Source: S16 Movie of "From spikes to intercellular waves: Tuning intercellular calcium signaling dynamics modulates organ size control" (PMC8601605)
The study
The authors combine a computational model with live imaging of wing imaginal discs, dissected from third-instar Drosophila larvae and cultured ex vivo, to ask how hormonal signals and gap junctions shape calcium activity across the tissue and how this relates to organ growth.

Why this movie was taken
It is one of a set in which insulin or G-protein signaling is genetically altered and compared with a control. Here nub-Gal4, which acts in the wing disc pouch, drives the calcium sensor GCaMP6f (grey, brighter when cytosolic calcium rises) together with a constitutively active insulin receptor (InsR-CA). The disc is in Grace's medium with low 20E (the hormone 20-hydroxyecdysone), a basal medium without fly extract. Single panel, spinning disc confocal, 20x. The methods give one image every 10 s for 1 h, which fits the 361 frames; the printed clock reads 00:00 min in both the first and last frames, so it appears not to advance. Scale bar 100 µm.

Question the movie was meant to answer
What calcium activity, if any, occurs in the pouch when the insulin receptor is constitutively active, and where, when and how far does it extend?

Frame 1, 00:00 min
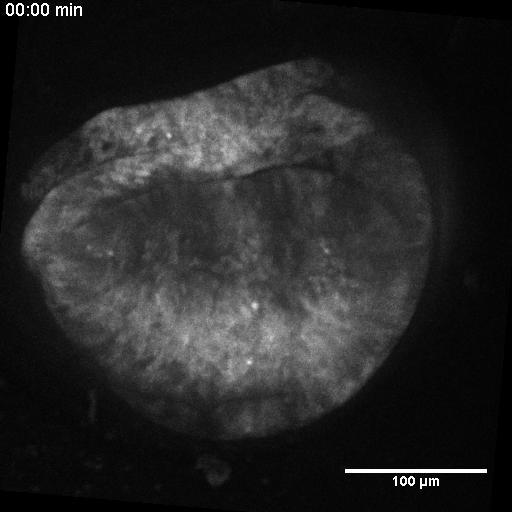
The wing pouch is a folded sheet of tightly packed columnar cells that will become the adult wing blade. In these cells, phospholipase C makes IP3, which opens IP3 receptors and releases calcium from the endoplasmic reticulum; SERCA pumps return it. Work in other discs shows that gap junctions, built largely from Innexin 2, can pass the signal between neighbours, so activity ranges from single-cell spikes to tissue-wide waves. Here the pouch cells also carry an always-active insulin receptor, which drives growth through PI3K and Akt and could feed into the IP3 pathway, perhaps through PLCγ. Because the basal medium lacks fly extract, a strong wave trigger in other cultures, the test is whether this receptor activity alone evokes calcium signals.

At the start, the pouch shows no distinct wave front or sharply bounded multicellular flash. GCaMP6f gives a diffuse signal, stronger in a broad band across one half of the pouch and in the folded tissue beside it, weaker in between. That pattern could reflect resting calcium, but uneven sensor expression or the curved epithelium crossing the focal plane could also produce it. A few isolated spots, about a cell's width or smaller, may be single-cell spikes or persistently bright dying cells; only their timing will tell.

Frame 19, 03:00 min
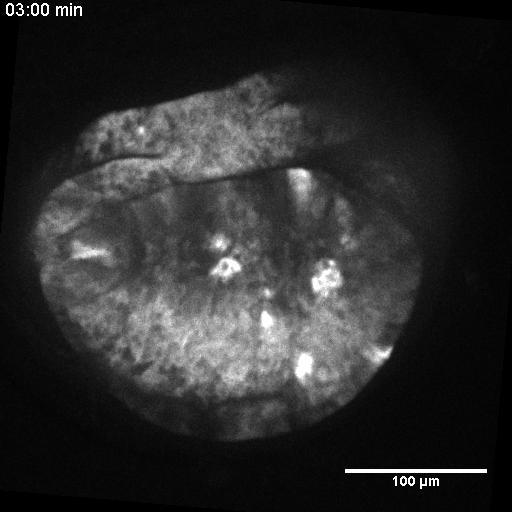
The pouch cells are firing brief, local calcium transients, so the tissue is active without fly extract. The two brightest pouch spots at the start faded within 30 s, which favours single-cell spikes over dying cells. By 00:30 GCaMP6f had flashed at several separate sites, most of them quiet by 01:00. New sites then fired, and by 03:00 about eight are active at once, scattered from the centre to the margin. Many are now multicellular patches, the largest about 20 µm across, probably several neighbours sharing IP3 or calcium through gap junctions. Their dark centres could be nuclei or silent cells.

One patch toward the side of the pouch dimmed and brightened again twice, as expected if SERCA refills the ER between IP3-driven releases. No front links the patches, suggesting each release stays below the threshold for spreading. Tissue movement changed the focal plane, so I discount the slight baseline change. Without the control, the insulin receptor's contribution remains unproven.

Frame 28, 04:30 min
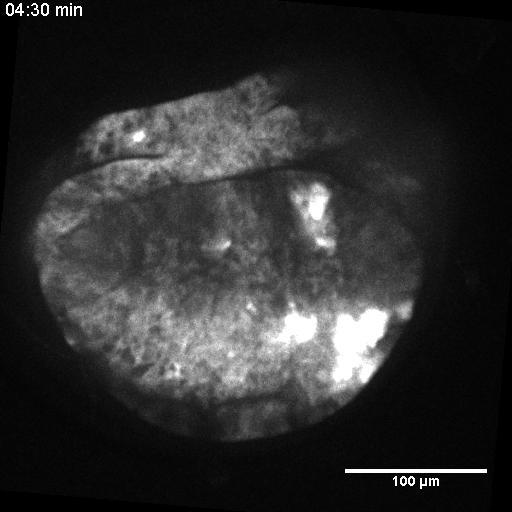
Some of the local releases have become intercellular waves, so the earlier suggestion that each stayed below the threshold for spreading no longer holds. GCaMP6f activity starting at one edge of the pouch expanded over 90 s into a patch about 40 by 60 µm, covering many cells. Its front advanced inward at roughly 0.3 µm/s, and by 04:20 cells at the margin behind it had dimmed. A second patch crept away from the fold at a similar pace, its starting end also going quiet. Such travel suggests IP3 or calcium crossing gap junctions and triggering fresh release in each neighbour, while SERCA uptake and IP3 receptor inactivation restore the cells behind.

Spread remains limited: the side patch that had refired by 03:00 grew to nearly 50 µm by 03:30, then collapsed by 04:00 as a new patch lit on its inner side. Others stayed as brief spikes, and the opposite half is now mostly quiet. Local differences in IP3 production or recovery could set who joins; whether the active insulin receptor raises that excitability is still a guess.

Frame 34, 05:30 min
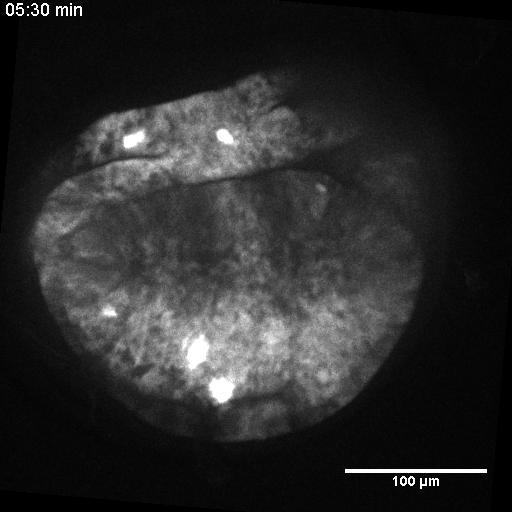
The pouch is ending one set of calcium waves and firing new, smaller ones elsewhere. The large marginal wave stopped short of the pouch centre: GCaMP6f dimmed in sections from 04:40, left a strip of cells near the margin by 05:10, and had returned to background by 05:30. The patch beside it had gone by 05:00, and the one near the fold faded abruptly at 05:10. Recovery to baseline argues against dying cells; it fits IP3 breakdown, IP3 receptor inactivation and SERCA uptake overtaking release, though their shares are unknown.

The quieter half fired again: sites arising from 04:40 gave a patch about 15 by 25 µm, then another appeared about 30 µm away at 05:20 and grew to nearly 20 µm. No continuous front joins them, so independent starts are as plausible as unseen IP3 transfer. Cells in the neighbouring fold also spiked, one site dimming at 05:10 and refiring at 05:20. Activity therefore moves between sites without spanning the pouch, probably because excitability is patchy.

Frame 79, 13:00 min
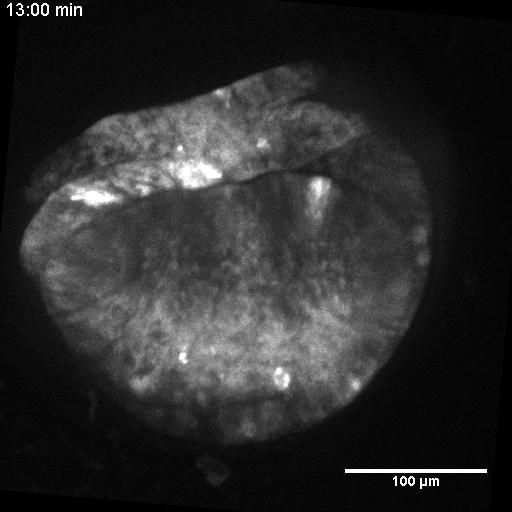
The pouch keeps producing short, local calcium releases, and the busiest cells change over time. After the 05:30 patches died out, activity thinned to a few sites. One neighbourhood in the half away from the fold was active at 06:40, 08:00 and 09:20, reaching about 25 µm. Positions differ by 10–30 µm, so repeated firing, shared excitability or slow IP3 transfer are all possible. By 10:30 only a few cell-sized spots remained, a lull that perhaps reflects chance or ER refilling and IP3 receptor recovery.

By 11:40 separate groups had fired again in mid-pouch and near the margin, then release shifted to the fold. A streak there and a patch beside it lit by 12:10; the patch stayed bright until 12:50, then dimmed and broke up as another streak lit further along. At 13:00 GCaMP6f marks two broken patches nearly 40 µm long on one side of the fold and a 30 µm streak across from them. The streaks probably show columnar cells cut lengthwise, releasing calcium along much of their height. Relay along the fold is possible, but no front links these sites to the rest, and coupling still seems to recruit only small groups.

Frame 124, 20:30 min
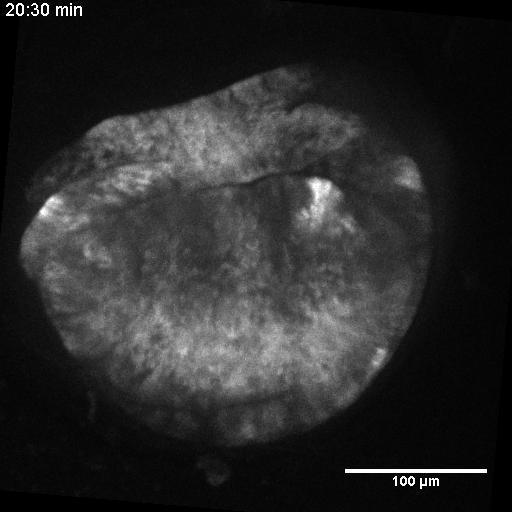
The pouch remains in a regime of brief, local calcium release, with sites switching on and off without building into a tissue-wide wave. The fold patches had gone by 13:30, while groups fired at the margin opposite. At 13:50 a spot lit further into the pouch, filled a 25 µm patch by 14:00, and widened to about 30 by 40 µm by 14:20 at roughly 0.5 µm/s. Its bright, cell-sized pieces separated by dimmer gaps suggest neighbours joined unevenly, although nuclei would also leave gaps. It arose about 50 µm from the fold streak after that had gone dark, so a separate start is more plausible than direct spread.

One pouch neighbourhood by the fold was active around 13:00, at 15:20–16:00 and again from 19:40 to 20:30, mostly quiet in between, now reaching about 40 µm. This suggests locally high excitability with ER refilling and IP3 receptor recovery between releases, but not a regular rhythm. Across the fold, one patch in the folded tissue fired repeatedly from 16:20 and again brightly at 18:00–18:50. Elsewhere, a marginal patch at 16:40 and several scattered groups at 18:00 gave way to a few compact spots by 19:20, before activity returned at the fold and margins. Persistent initiation with short reach suggests IP3 production is sufficient locally but too weak or patchy to carry signals across the pouch.

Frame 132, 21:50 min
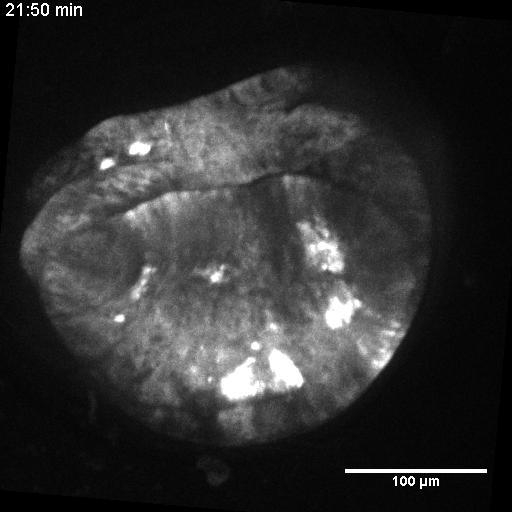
The pouch is entering a burst of calcium release, the densest and brightest yet. The fold group active at 20:30 had faded by 21:00, while single-cell spikes began in the opposite half at 20:40. By 21:40 about ten groups were firing, many tens of micrometres apart, so one travelling wave is unlikely. Perhaps many cells recovered together after the earlier releases, or IP3 production rose across the pouch; chance clustering is also possible.

Spread within each group is fast but still confined. Near the margin opposite the fold, a spot of about 10 µm became a 25 µm patch between 21:00 and 21:10, faster than the earlier waves, then grew only slowly to about 35 µm. Beside it, two small clusters filled into one wedge by 21:50, fitting gap-junction recruitment. Another patch of roughly 15 µm almost vanished between 21:40 and 21:50, while the large ones persisted. Release duration and reach therefore differ locally, and activity remains a mosaic rather than a pouch-wide wave.

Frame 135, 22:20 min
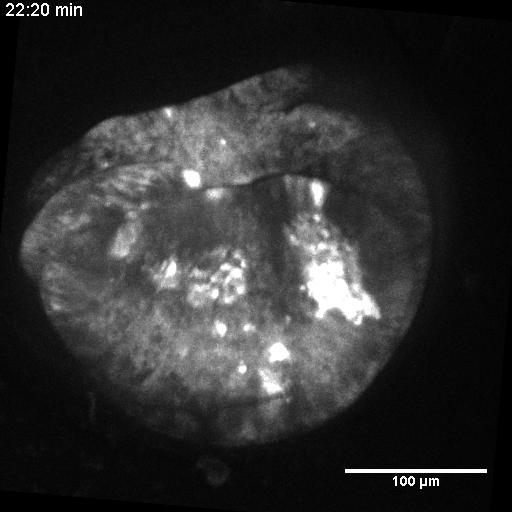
Neighbouring calcium releases are merging, so the pouch is now signalling over longer distances than before. The two groups on one side of the pouch became continuous by 22:00, and by 22:20 GCaMP6f marked a band about 90 µm long, the largest so far, running from near the fold toward the margin. Dimmer active cells join it to a bright wedge at the fold itself, making nearly 120 µm in all. I called these groups confined at 21:50; that no longer fits. Filling of the gap within 10 s suggests gap-junction recruitment of the cells between them, though simultaneous local release could look the same.

In mid-pouch, activity grew outward from a small cluster to roughly 40 µm, slowing after 22:10, with bright and dark cell-sized pieces suggesting patchy recruitment. The marginal wedges also fused by 22:00 and sent activity inward, then went largely dark by 22:10, consistent with calcium reuptake and receptor inactivation. New sites fired at the fold by 22:20. Reach has increased, but no wave crosses the whole pouch.

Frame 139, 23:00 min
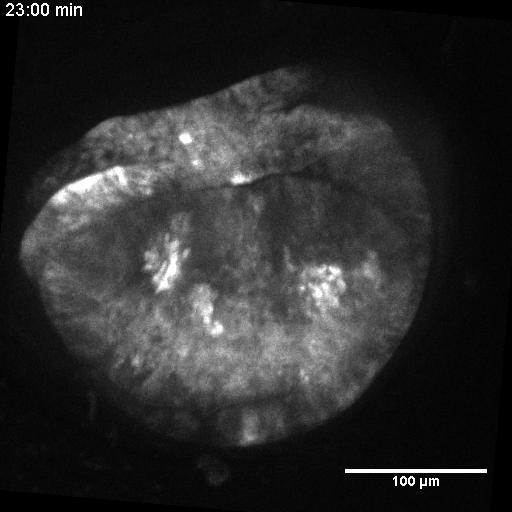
The pouch's large release is shutting down while a new wave starts at its edge. In the long band, GCaMP6f stayed high until 22:40, then dimmed first at the fold end, leaving about 70 µm at 22:50 and a core roughly 30 by 35 µm by 23:00. The outer cells recover first, so the core either releases longer or started with more calcium for SERCA to clear.

In mid-pouch, two groups briefly joined into one arc about 75 µm long at 22:30, but the bridge faded by 22:50. The inner group meanwhile linked with a spiking cell cluster farther from the fold, then thinned to a strip. Such short-lived bridges fit gap-junction recruitment, though independent firing remains possible.

The new wave followed a 30 µm streak that lit along the fold at 22:30. A spot near 20 µm appeared beside it at the pouch edge at 22:40, reached about 50 µm by 22:50 and nearly 60 µm by 23:00, extending mainly along the edge at roughly 2 µm/s, fastest in the first 10 s. That is several times faster than the 0.3 µm/s front seen earlier, perhaps because these cells had more IP3 or had fully recovered. Most scattered spikes away from the fold ended within 10–20 s, and still no wave spans the pouch.

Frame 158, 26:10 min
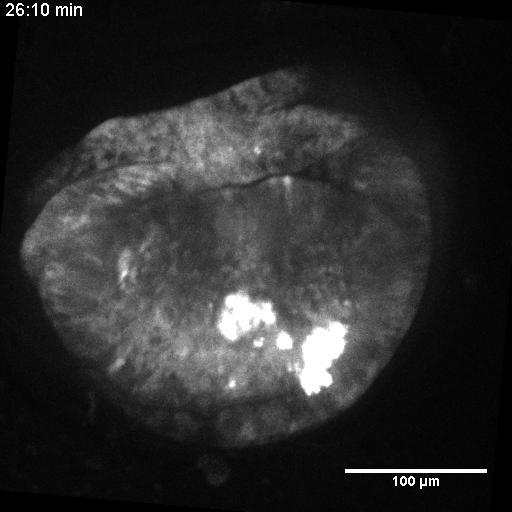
The pouch went through a partial lull and then released calcium strongly again in one half. The edge wave kept moving along the fold, concentrated into a dense patch by 23:30 and faded by 24:00; the mid-pouch strip ended about 23:50. A streak about 50 µm long at the margin opposite the fold, present at 23:30, had also faded to a spot by 24:00. Small new groups still fired: a chain of cells down mid-pouch at 23:50–24:20, then a patch in the folded tissue that stayed bright until 25:00. Initiation thus persisted while recruitment fell.

Two groups in the half away from the fold, roughly 10–20 µm across at 25:40, then grew by 26:10 to about 45 and 55 µm. The longer one extended mainly toward the margin at about 1 µm/s, again a fast front. GCaMP6f fills both densely, suggesting nearly every cell joined, though saturation could hide silent ones.

The longer patch borders the core of the earlier long band without re-entering it, so those cells may still be refractory while rested neighbours carry the signal through gap junctions. A neighbouring group nearly vanished meanwhile, so excitability remains patchy and no wave spans the pouch.

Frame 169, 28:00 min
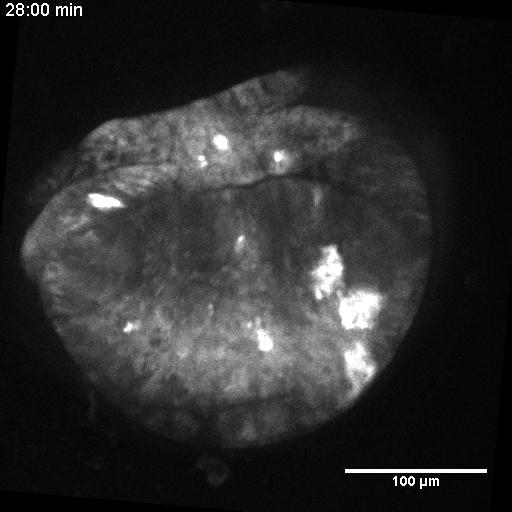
The pouch's big release has turned into a travelling wave. By 26:30 the longer patch had grown to about 50 by 60 µm and activity between it and the mid-pouch group joined them across roughly 115 µm. Cells on the mid-pouch side then went dark from 26:50, leaving by 27:20 a narrow band about 75 µm long and 15 µm wide. By 27:40 the band had swung toward the side margin at roughly 1 µm/s. That fits gap-junction relay, with IP3 receptor inactivation and SERCA uptake clearing cells behind the front.

By 28:00 the front had broken into patches. With a group that arose separately from a spot seen at 27:40, they form a row of three, about 105 µm end to end. Patchy excitability or missing IP3 could leave the gaps.

Elsewhere release stays local: a 20 µm mid-pouch group lit and shrank within 40 s, and a streak beside the fold, lit at 27:00, was off at 27:20 and back by 28:00, so recovery there can take under a minute. The opposite half fired only small spots near its margin and was not recruited by the wave.

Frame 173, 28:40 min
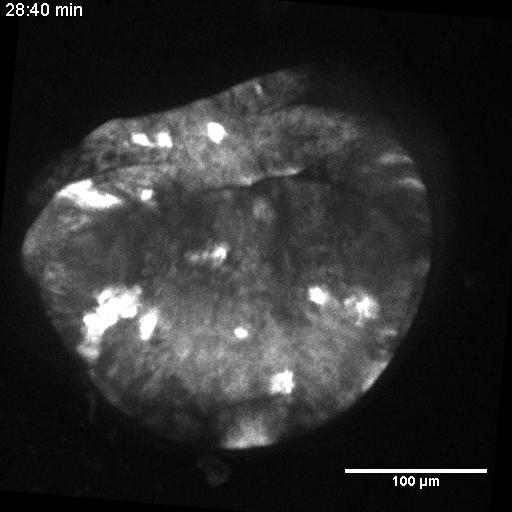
The pouch's calcium activity is moving to fresh cells: the row of patches left by the wave is shutting down while the quiet half fires. In the row, the patch nearest the pouch centre broke up from 28:10. The middle one spread further until 28:20, to about 40 µm, then fragmented, leaving only two small groups by 28:40. The third withdrew to the margin. This fits IP3 receptor inactivation and SERCA uptake ending the relay cell by cell.

On the opposite side, faint GCaMP6f spots at 28:10 became scattered clusters by 28:20 and fused into a patch nearly 60 µm long by 28:40, probably by gap-junction recruitment. It lies about 170 µm from the row, too far for the roughly 1 µm/s wave to reach, so it probably started independently.

The fold streak meanwhile lengthened to about 45 µm toward the margin. Two cell-sized spikes elsewhere merged into a 15–20 µm patch at 28:30 and were off by 28:40. Activity is again widespread but discontinuous.

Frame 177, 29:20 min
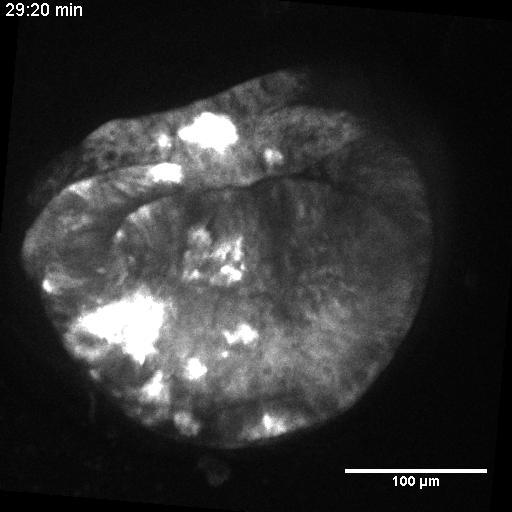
The pouch has shifted its calcium release almost entirely to one half, where groups keep recruiting neighbours while the half that carried the earlier wave falls silent. The row's last two groups faded by 29:00 and the side margin was quiet by 29:20, consistent with cells there being refractory after the wave.

In the active half, two adjoining groups fused by 28:50 and spread to about 70 by 55 µm by 29:20, reaching inward and toward the margin. Small groups also lit beside it from 29:00, either ahead of its front or independently. The mid-pouch cluster grew to roughly 40 µm but stayed broken into cell-sized pieces, again suggesting patchy recruitment.

Along the fold, the streak joined a nearby spot, then its marginal end dimmed, leaving about 20 µm at the inner end. Activity thus shifted roughly 50 µm in 40 s, close to the earlier 1 µm/s, so relay is plausible. In the adjoining folded tissue, a spot grew to about 40 µm, showing that these cells also spread releases.

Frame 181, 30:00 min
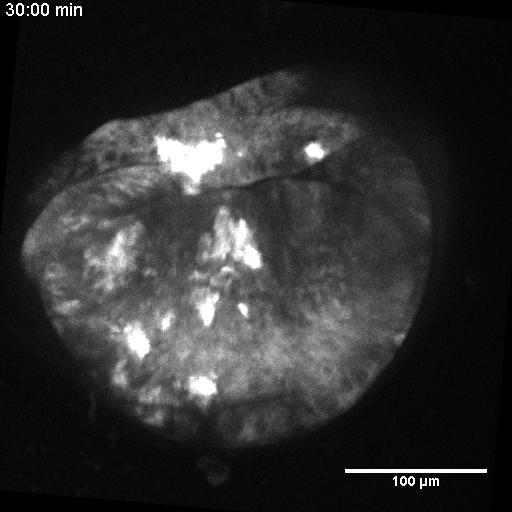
The pouch's largest release spread once more and is now ending, while the fold release keeps travelling, so activity is being handed on rather than building into one wave. From the 70 by 55 µm patch, GCaMP6f activity reached on toward the side margin, where it met a marginal group, so that by 29:40 active cells formed a continuous, patchy band of roughly 100–120 µm. Cells on the margin side then faded, leaving a strip about 50 µm long by 29:50 and a core near 25 µm by 30:00, fitting SERCA uptake and IP3 receptor inactivation.

The inner-end fold patch spread inward and into the adjoining folded tissue, reaching almost 50 µm across. It covered about 30 µm in 40 s, close to the earlier 1 µm/s, which strengthens the relay reading. The patch already firing in that tissue meanwhile vanished, and the advancing activity mostly skirted those cells, perhaps because they are refractory.

In mid-pouch, the cluster split, dimmed, then brightened into patches spanning about 80 µm with gaps. Nearer the side, a narrow streak at 29:30 widened to about 40 µm. The half crossed by the earlier wave stays almost silent, so recovery or IP3 supply there probably still limits firing.

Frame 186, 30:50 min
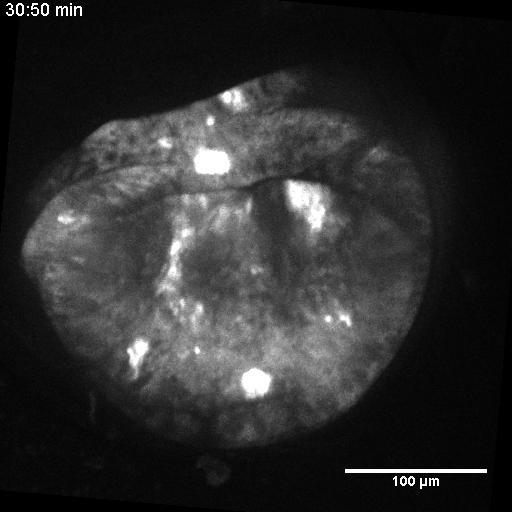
The pouch's previously silent half is firing again while the mid-pouch release moves outward and leaves quiet cells behind. Beside the fold, a streak lit at 30:30 widened to about 30 by 35 µm by 30:50, and small spikes appeared further into that half. My reading that recovery or IP3 supply limits this half therefore no longer holds throughout. The streak lies across the fold from a small patch that was then fading, so relay is possible, though a separate start is as likely.

In mid-pouch, the cells bright at 30:00 went dark. GCaMP6f now marks a broken arc around them, strongest in a strip about 45 µm long toward the side, fitting gap-junction relay away from refractory cells.

The fold release spread along the folded tissue to about 75 µm by 30:20, then shrank to a 25 µm core. Near the margin opposite the fold, one patch died by 30:30 and another arose about 40 µm away, so no single wave organises the pouch.

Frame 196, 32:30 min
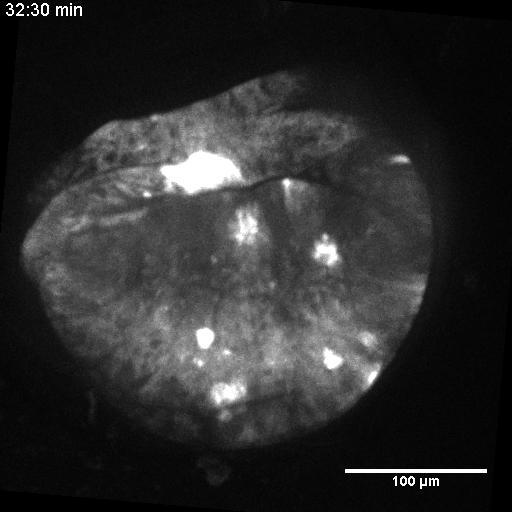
The pouch's calcium release is spreading thinner and turning over quickly, except at the fold, where one release has revived. The 25 µm core left in the folded tissue grew along the fold from 31:20, reaching about 55 µm by 32:30. Its site has stayed bright throughout, so these cells may have sustained IP3 production or slow calcium clearance. Pouch cells directly across the fold lit by 31:00 but were mostly dark by 31:40.

In mid-pouch, the arc's strip faded. A 20–25 µm group lit beside the dark centre at 31:00, and by 31:40 activity had shifted inward and toward the fold. The inward part died by 32:10 while the fold-side part brightened, so cells at or near the recently fired centre had recovered within roughly two minutes.

Near the margin opposite the fold, neighbouring groups joined across about 75 µm at 31:30, then split and shrank within 20–30 s. In the formerly silent half, the fold streak sent activity into the pouch, spanning nearly 70 µm by 31:10, about 1 µm/s. The leading group then detached and died by 32:00 while the fold end dimmed more slowly, as expected for a short-range relay that runs out. Separate spots now fire along the side margin, which again favours independent starts.

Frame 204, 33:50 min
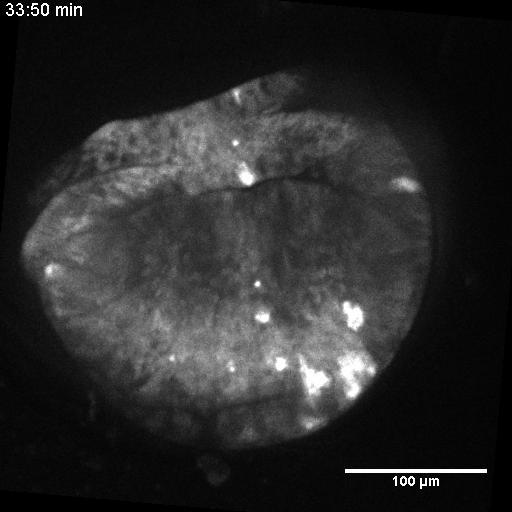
The pouch has shifted its calcium release from the fold to the side margin of the formerly silent half. The fold release ended abruptly: between 32:40 and 33:00 it collapsed from about 50 µm to scattered spots and a patch near 20 µm, of which a small remnant persists. Most of those cells therefore can still clear calcium quickly, so any sustained IP3 production is probably confined to the remnant.

Between the pouch centre and that side margin, a 20 µm group spread to about 50 µm by 33:00, then thinned to a strip reaching toward the fold by 33:20 and was almost off by 33:40. Side-facing cells darkened first, fitting relay with recovery behind the front. Its grainy GCaMP6f signal again suggests uneven recruitment. A dense group about 35 µm long also fired away from the fold at 32:50–33:00 and broke up by 33:40.

Along the side margin, separate spots became a broken strip of roughly 65 µm by 33:00. As it faded, spots just inside it grew by 33:40 into patches 20–25 µm across, perhaps recruited through gap junctions, though independent starts remain possible. These cells have clearly recovered excitability.

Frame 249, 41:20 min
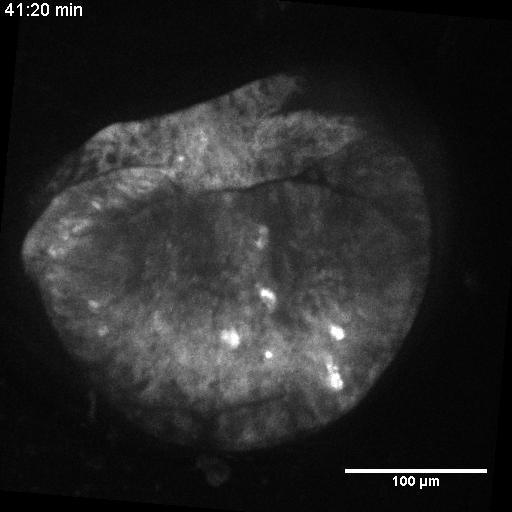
The pouch's calcium activity has shrunk from large recruited patches to scattered small groups, but only after one more wave. In the formerly silent half, a group just inside the side margin spread to about 40 µm by 35:00, while at 34:40 neighbouring groups nearer the centre briefly joined across about 60 µm. That activity mostly faded, and by 36:00 two fresh compact patches lay nearby. At 36:30 they fused, and GCaMP6f marked a dense band about 70 µm long whose fold side darkened as the far side filled, leaving a 45 µm patch by 37:00. This fits gap-junction relay with IP3 receptor inactivation and SERCA uptake behind the front. A separate marginal wedge reached about 40 µm beside it; both were nearly off by 37:40.

A streak over 50 µm long lit along the fold in the opposite half at 35:00 and faded within a minute. That half's margin then fired from 37:20 to 38:40, and a grainy mid-pouch group reached nearly 50 µm at 38:20. After that, groups were mostly 15–30 µm across, and by 41:20 most were 10–20 µm or smaller.

Bright flashes show that GCaMP6f still reports release, so reduced recruitment is likely, perhaps through weaker IP3 production or incomplete ER refilling. Earlier lulls reversed, so this need not be a lasting decline. The fold remnant went dark soon after 33:50, which weakens my suggestion of sustained IP3 production there.

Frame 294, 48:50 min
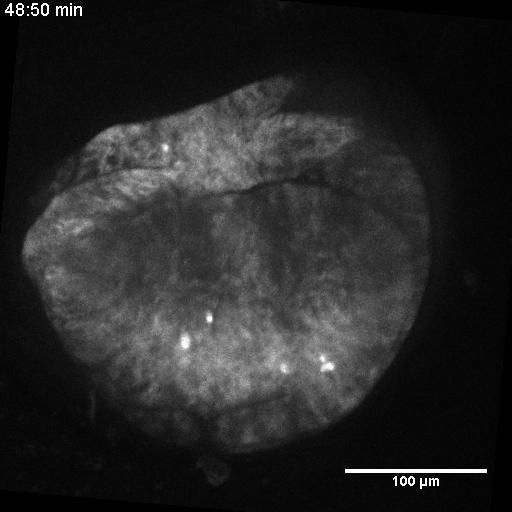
The pouch has settled into sparse releases separated by near-silent spells, but its cells can still recruit many neighbours. At 42:00 a streak lit on the pouch side of the fold, and by 42:10–42:30 a grainy group about 40 µm long was active just beyond it, further from the fold, so a short relay is plausible; a compact patch in the folded tissue fired at the same time. GCaMP6f activity was then almost absent by 43:50. By 45:00, a loose mid-pouch group about 30 µm across was firing alongside several compact spots.

The pouch neighbourhood by the fold that fired repeatedly in the first half hour lit again: weakly at 45:20–45:40, then as a dense patch about 45 µm long at 46:20 that widened across the fold edge until 46:40 and was fading by 47:00. At 47:40 little remained but one bright 10 µm spot, and by 48:50 a few cell-sized spots and clusters were firing, mostly in the half away from the fold.

The fold patch argues against a pouch-wide loss of gap-junction coupling or ER calcium. More likely, IP3 now reaches the spreading threshold less often and in fewer places. Waning of stimulation in culture is one possible cause; chance is another. Even with the receptor constitutively active, calcium firing is not constant.

